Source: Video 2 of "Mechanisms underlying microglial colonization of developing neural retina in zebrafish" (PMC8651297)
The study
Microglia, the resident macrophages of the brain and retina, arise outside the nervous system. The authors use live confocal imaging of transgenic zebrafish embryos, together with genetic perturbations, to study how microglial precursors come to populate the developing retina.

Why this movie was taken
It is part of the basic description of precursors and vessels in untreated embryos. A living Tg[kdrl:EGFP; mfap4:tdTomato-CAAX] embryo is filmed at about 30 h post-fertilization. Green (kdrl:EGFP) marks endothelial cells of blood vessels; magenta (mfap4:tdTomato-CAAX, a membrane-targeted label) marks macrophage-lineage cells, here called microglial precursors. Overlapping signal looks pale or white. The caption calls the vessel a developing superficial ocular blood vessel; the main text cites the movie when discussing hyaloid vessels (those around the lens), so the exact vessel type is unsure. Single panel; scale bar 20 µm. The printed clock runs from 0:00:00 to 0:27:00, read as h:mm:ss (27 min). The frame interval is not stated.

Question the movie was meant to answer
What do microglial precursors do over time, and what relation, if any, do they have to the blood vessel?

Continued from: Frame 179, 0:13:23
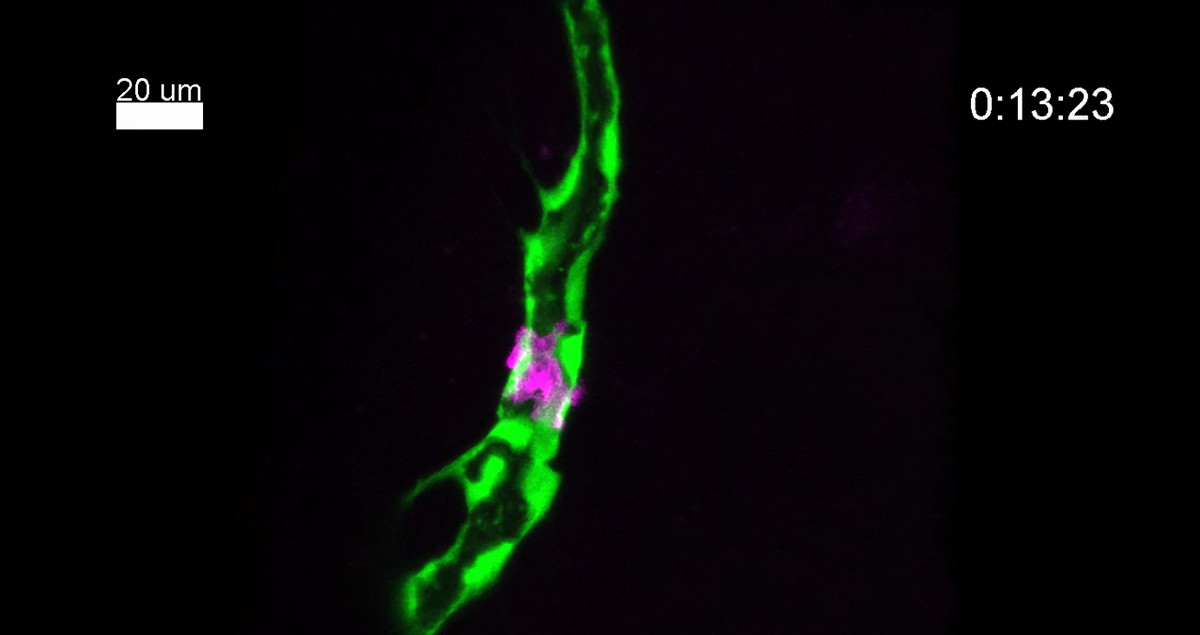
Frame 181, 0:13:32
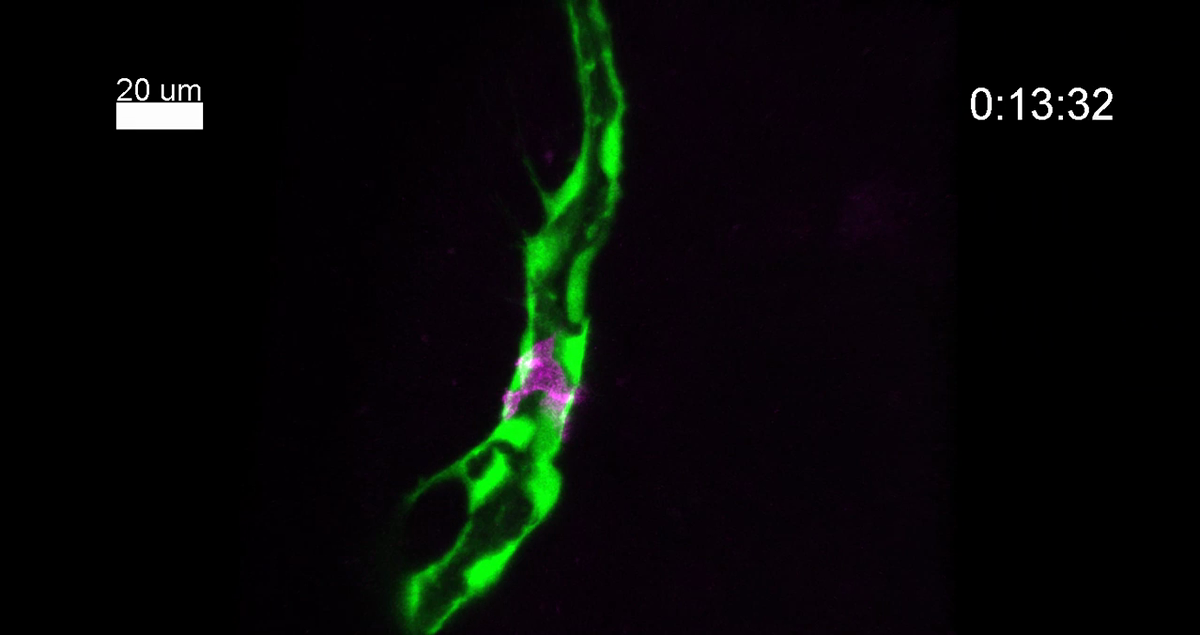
The microglial precursor now makes a coordinated step along the vessel: both wall-hugging lobes advance toward the branched end while its rear draws in. The far-wall lobe has pushed about 5 µm forward and the near-wall lobe about 3 µm. The rear arms have merged into one short peak, shifted about 3 µm the same way. Nearby endothelial landmarks barely move along the axis, so this is not drift.

The far-wall overhang is mostly gone and the intensely mfap4-labelled centre has thinned into an even sheet, so stored membrane has probably flowed into the lobes. Adhesion along the walls could give them traction, leaving the cell arched between two legs; this shape does not show which side of the wall it occupies.

Only 9 s separate these frames, but the previous image was probably held from about 0:12:00, so the step likely took about 90 s. My reading of the near-wall lobe as mainly an anchor was premature, though one step is not yet sustained migration.

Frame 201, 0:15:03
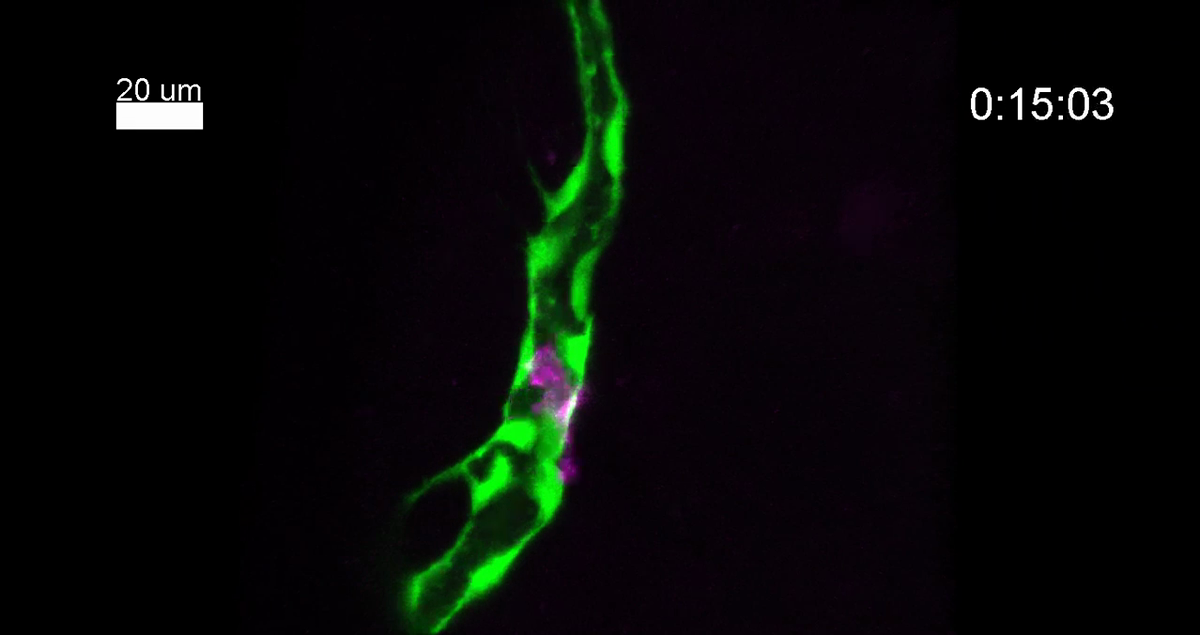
The microglial precursor has committed to one front: it has let go of the far wall and is stretching along the near wall toward the branched end. The far-wall leg and its overlap with kdrl:EGFP have almost vanished, leaving only slight contact toward the rear, while the near-wall lobe has extended about 10 µm into a narrow process with a blunt, mfap4-labelled tip. Actin assembly and adhesion have probably become concentrated along this wall, with membrane from the lost leg feeding the advance.

The process has passed along the first of the two newly divided endothelial cells, and its tip lies just outside the second, thicker daughter beyond the cleft. This is the best sign yet that the leading part crawls on the outer surface; the body over the core could still be on either side of the wall. A bright strip of overlap along the near wall suggests close apposition that could provide traction.

The rear has followed by only about 2 µm, so the cell has elongated more than it has moved. This second consecutive advance strengthens the case for travel along the vessel. The cleft between the daughters is shallower and their chromosome bands are barely discernible, as expected of cells flattening back into the wall after division.

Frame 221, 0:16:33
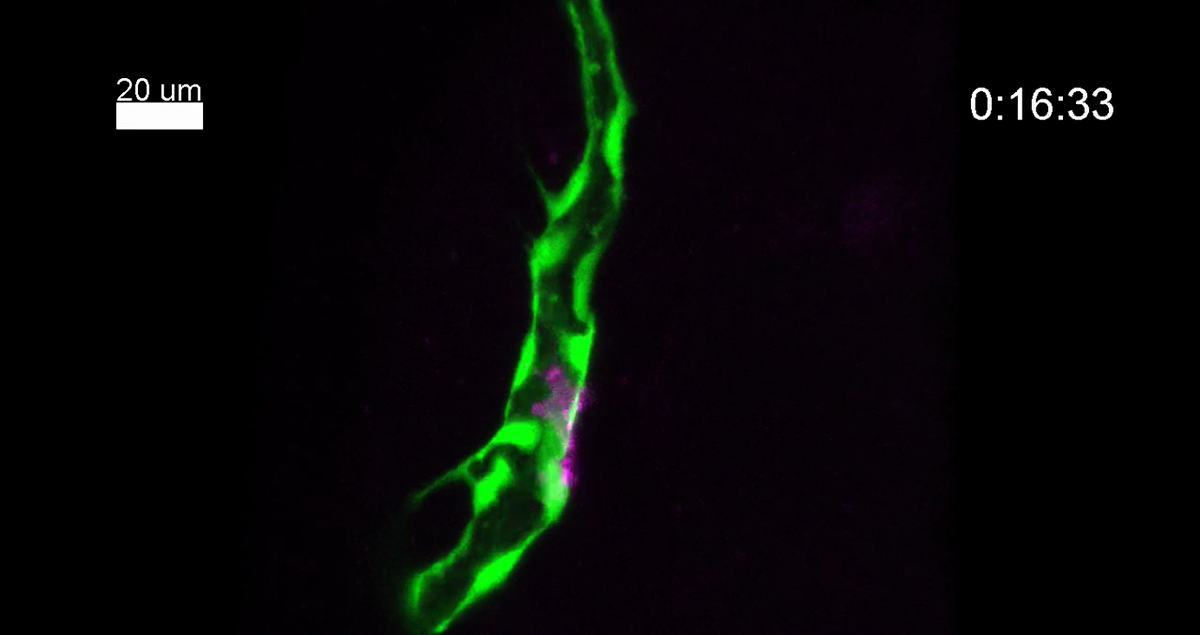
The microglial precursor is now moving along the vessel rather than just stretching: its rear releases the far wall and follows while its front spreads over the endothelium. The last overlap with kdrl:EGFP on the far wall is gone and the trailing edge has moved about 5 µm toward the branched end, more than nearby endothelial landmarks shift. Loss of rear adhesion followed by actomyosin contraction would produce this.

At the front, the narrow process has thickened along the near wall, and a new diffuse patch of marker overlap covers the thick endothelial body beyond the cleft, one of the two daughters of the recent division. The patch reaches about 5 to 6 µm past the former tip. The front has probably flattened into a thin sheet over that cell, fed by membrane from the rear, whose mfap4 signal has thinned. Membrane still lines the wall's outer edge, which favours crawling outside, although the flattened view does not settle it.

This third consecutive advance makes travel along the vessel the best reading. The cleft between the daughters has nearly smoothed out, and the first daughter has become thin and faint. The dark core beside the second is now about 10 µm wide, against about 7 µm while the cells were pinched apart, probably lumen space regained as the rounded cells flatten, though a depth shift could contribute.

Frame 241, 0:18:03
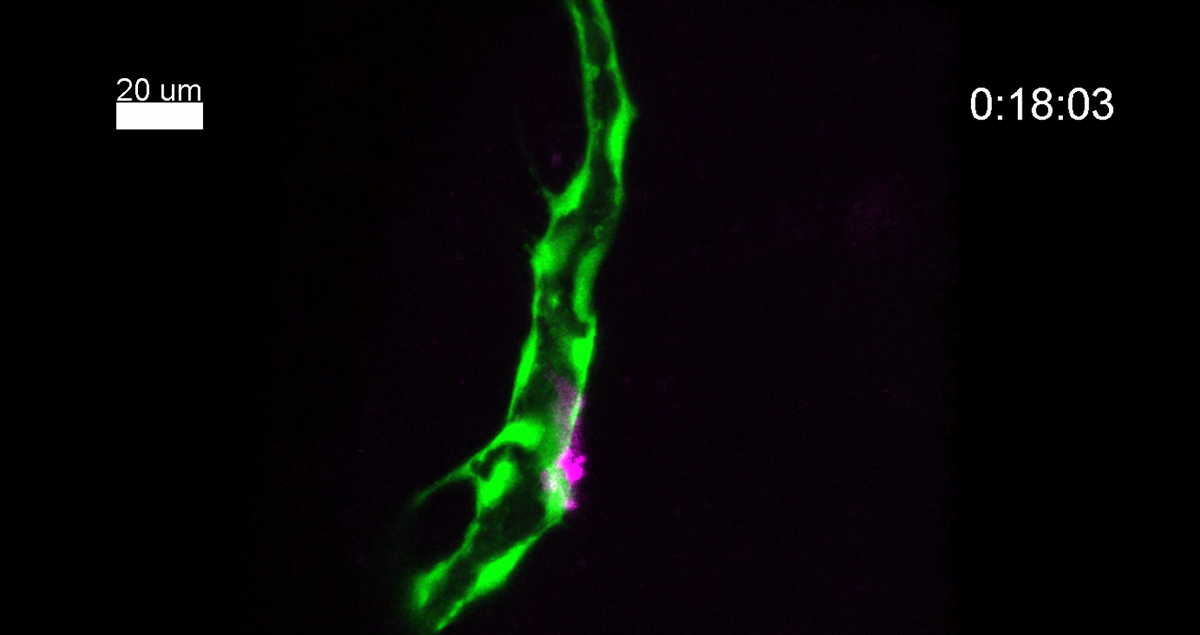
The microglial precursor has carried most of its bulk forward along the near wall, turning its former body into a thin tail. The lobed, mfap4-labelled mass over the vessel core has narrowed from about 11 to 5 µm, lost its side arms and faded. At the front, a compact, very bright, ruffled mass has built up beside the thick endothelial body near the branch. Rear contraction probably drove cytoplasm and membrane forward along the wall while the front stayed attached.

The bright mass bulges about 4 µm into the surrounding tissue, strengthening the case that this part lies on the outer surface. The tail could still be on either side of the wall. A small tip now lies about 5 µm farther along the wall's outer edge, but only about level with the earlier diffuse overlap patch, so the front has gained little new ground; the main event is the body catching up. This fourth forward step supports travel along the vessel, while the endothelium shows no clear remodelling.

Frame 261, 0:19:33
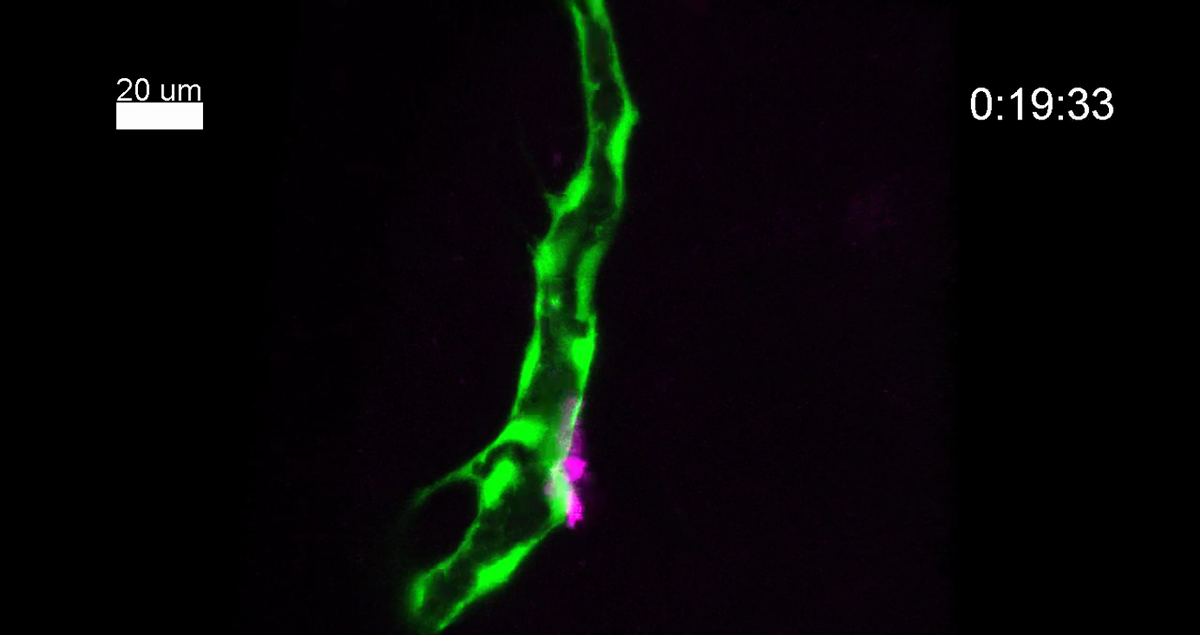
The microglial precursor is now translocating along the near wall, its front and rear moving together. The faint tail over the vessel has shortened by about 5 µm and narrowed, while the tip has gained about 4 µm along the wall's outer edge, so total length stays near 30 µm. Endothelial landmarks barely shift. Balanced front protrusion and rear contraction would produce this, averaging roughly 3 µm/min over the step.

The single bright, ruffled mass has become two smaller mfap4-labelled masses, one staying in place and one about 9 µm ahead, near the bend in the wall. Membrane and cytoplasm have probably flowed into the new front. The diffuse overlap over the thick endothelial body has faded as membrane outside the wall has increased, strengthening the case for crawling on the outer surface; the tail's side remains unresolved.

The tip now projects just beyond the bend, so it could follow the wall round or leave it. The endothelium shows no clear remodelling.

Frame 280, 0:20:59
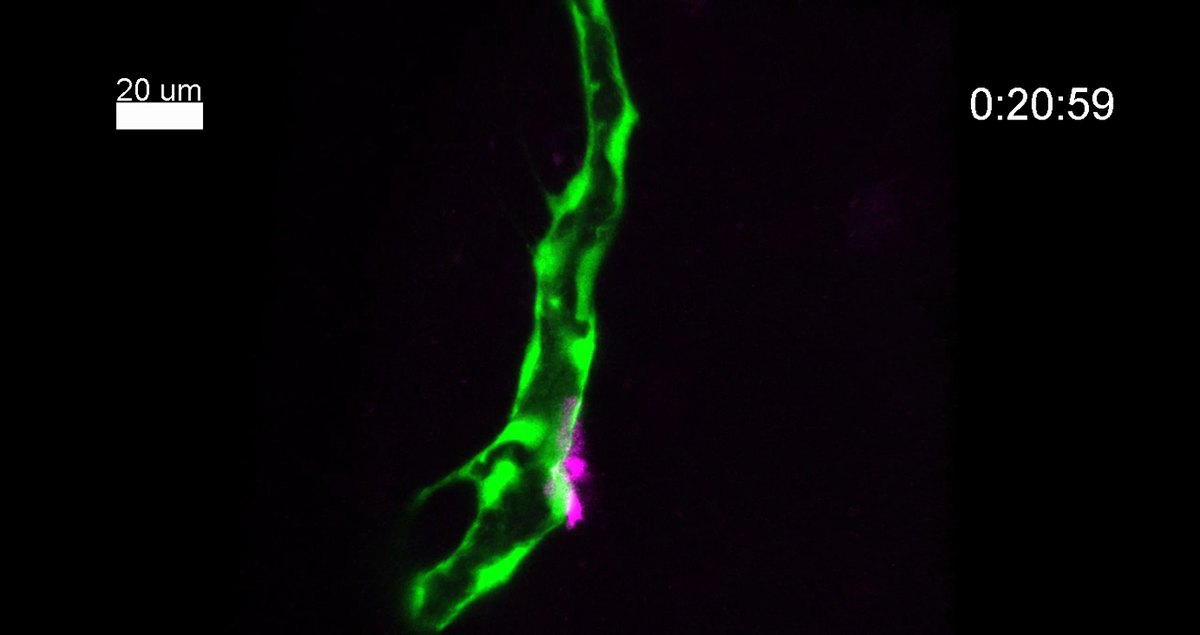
The microglial precursor shows no visible movement here. Its thin tail still lies over the vessel, its two mfap4-labelled masses still sit along the near wall's outer edge, and its tip is still just beyond the bend. This is not evidence of a pause: the next 90 s step would be due just after this frame, so the display is probably still holding the same acquired image, now rendered in slightly finer detail. Whether the tip will follow the wall round the bend or leave it therefore remains open.

The finer detail does temper my last note: a thin patch of marker overlap persists on and beside the thick endothelial body, so the cell may still spread a sheet across it as well as hugging the outer edge. The bright masses outside the wall still favour crawling on the outer surface. The endothelial cells are unchanged; a few hair-thin projections on the opposite flank look clearer, but this need not mean new outgrowth.

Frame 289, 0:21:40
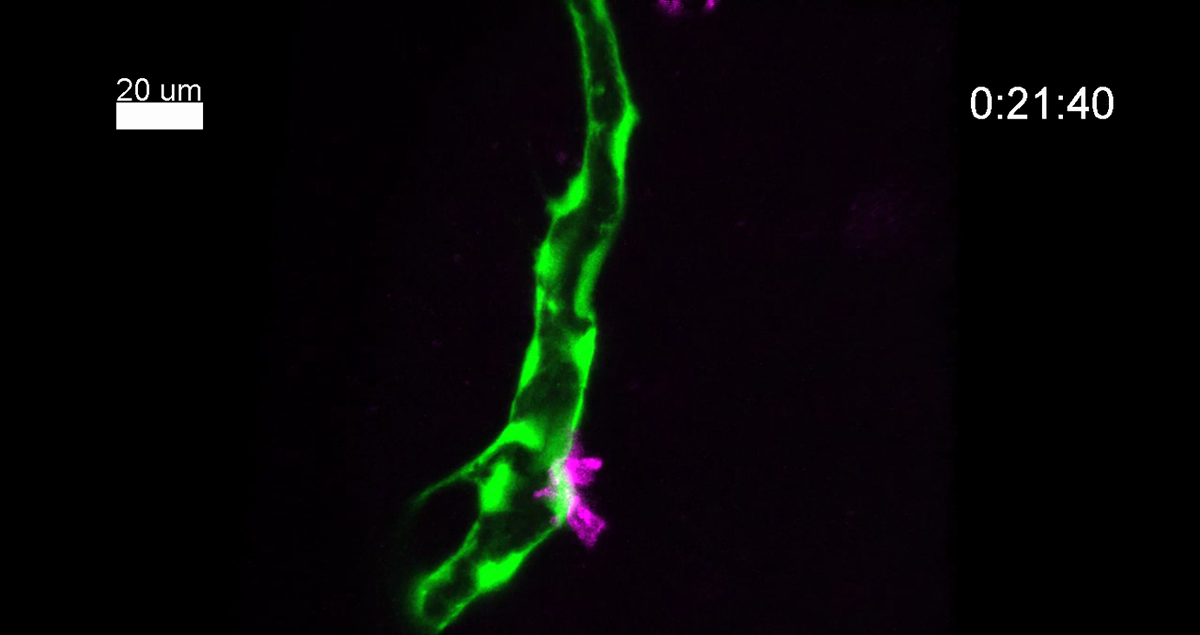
The microglial precursor has finished drawing in its tail and is now probing outward from an anchored position at the bend. The thin process over the vessel has retracted by about 8 µm, probably through rear contraction. Two blunt, mfap4-labelled arms push into the surrounding tissue: the rear one ends about 6 µm from the wall, and the front one about 9 to 10 µm. The leading tip has therefore left the wall rather than followed it round, although this could be another temporary probe.

Strong overlap with kdrl:EGFP along the thick endothelial body suggests close apposition that holds the cell while its arms explore. A thin spike reaches about 4 µm over the vessel core, but whether it lies above the core or inside it is unresolved.

Beside the vessel's thin end, mfap4-labelled fragments appear at the edge of view, about 12 to 25 µm from the wall. They are probably the edge of a second precursor arriving, with no visible vessel contact. The endothelium shows no clear remodelling.

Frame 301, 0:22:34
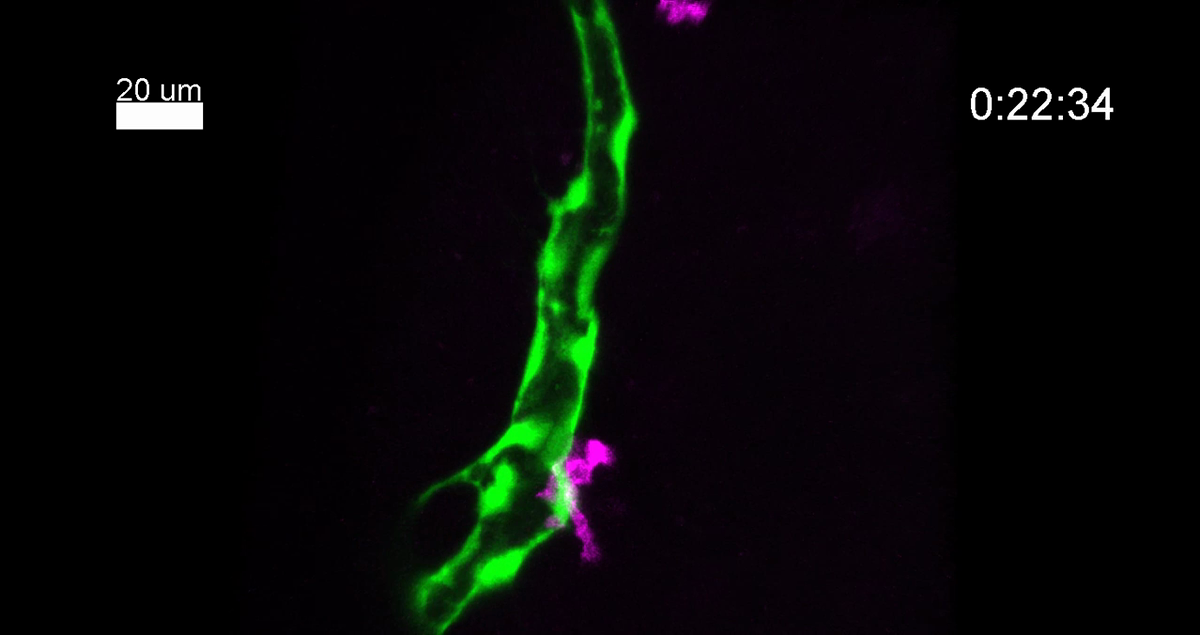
The microglial precursor is splitting its effort between two opposing arms while its middle stays fixed to the vessel wall at the bend. The front arm has thinned from a broad lobe to a narrow, knobbed process ending about 11 µm from the bend, slightly farther than before. The rear arm now ends about 9 µm from the wall instead of 6 and has swollen into an intensely mfap4-labelled bulb. Membrane and cytoplasm have probably shifted into the rear arm, so the front arm is no longer clearly dominant, and leaving the wall still looks like probing rather than a committed departure.

Strong overlap with kdrl:EGFP persists along the thick endothelial body, and the spike over the core has become shorter and blunter, consistent with continued anchoring there.

Beside the thin end of the vessel, the separate fragments have become one ruffled mass reaching a few micrometres farther into view. This strengthens the case for a second precursor, still without visible vessel contact. The endothelium mainly shows small shifts.

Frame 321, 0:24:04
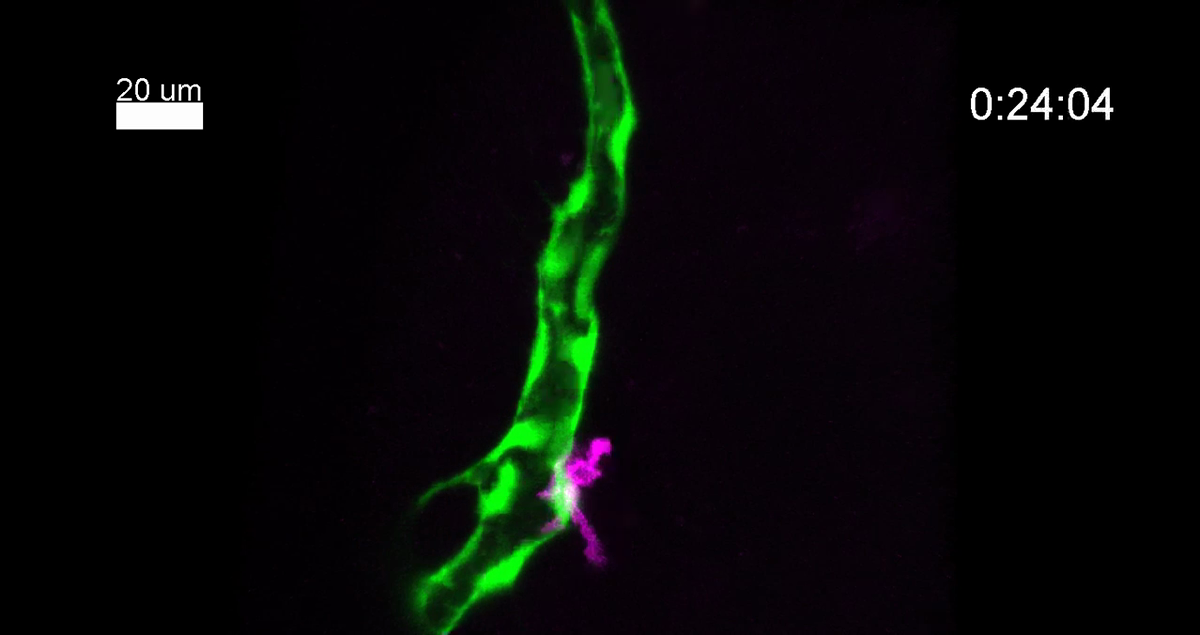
The microglial precursor is drawing bulk back toward its foothold on the vessel while keeping both exploratory arms out. The rear arm still ends about 9 µm from the wall, but its swollen, mfap4-labelled bulb has slimmed to a small knob and its base has become denser. Contraction has probably returned membrane and cytoplasm toward the wall. The front arm has gained only about 2 µm and stays thin, so neither arm is pulling the cell away.

Overlap with kdrl:EGFP has become a brighter, more compact patch on the thick endothelial body. This suggests a concentrated contact site, though stacked membrane would look the same.

The probable second precursor beside the thin end has almost vanished from view, having withdrawn or changed depth. My earlier word "arriving" was therefore premature, and it never visibly touched the vessel.

Diffuse kdrl:EGFP signal now fills parts of the vessel core, more likely a shift in the sampled depth across the endothelial wall than remodelling.

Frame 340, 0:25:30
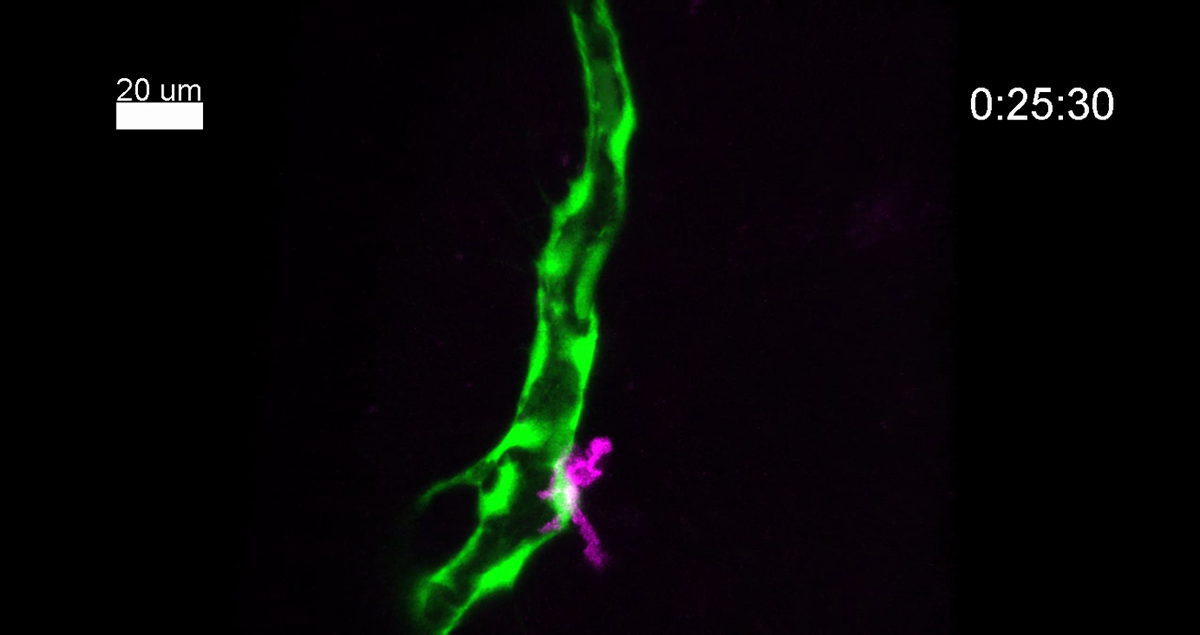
The microglial precursor shows no visible change: its contact patch on the thick endothelial body, its knobbed rear arm, its thin front arm and the short spikes over the vessel core all keep their shape and reach. This is not evidence that the cell has paused. It has reshaped at nearly every earlier step of about 90 s and the next is due just after this frame, so the display is probably still holding the image acquired near 0:24:00. Whether the arms will withdraw to the wall or one will pull the cell off the vessel therefore stays open.

The probable second precursor still leaves only a faint mfap4-labelled trace at the edge of view beside the thin end. The endothelial cells, including the diffuse kdrl:EGFP signal across parts of the core, are also unchanged, so this interval cannot test whether that signal reflects sampling depth or remodelling.

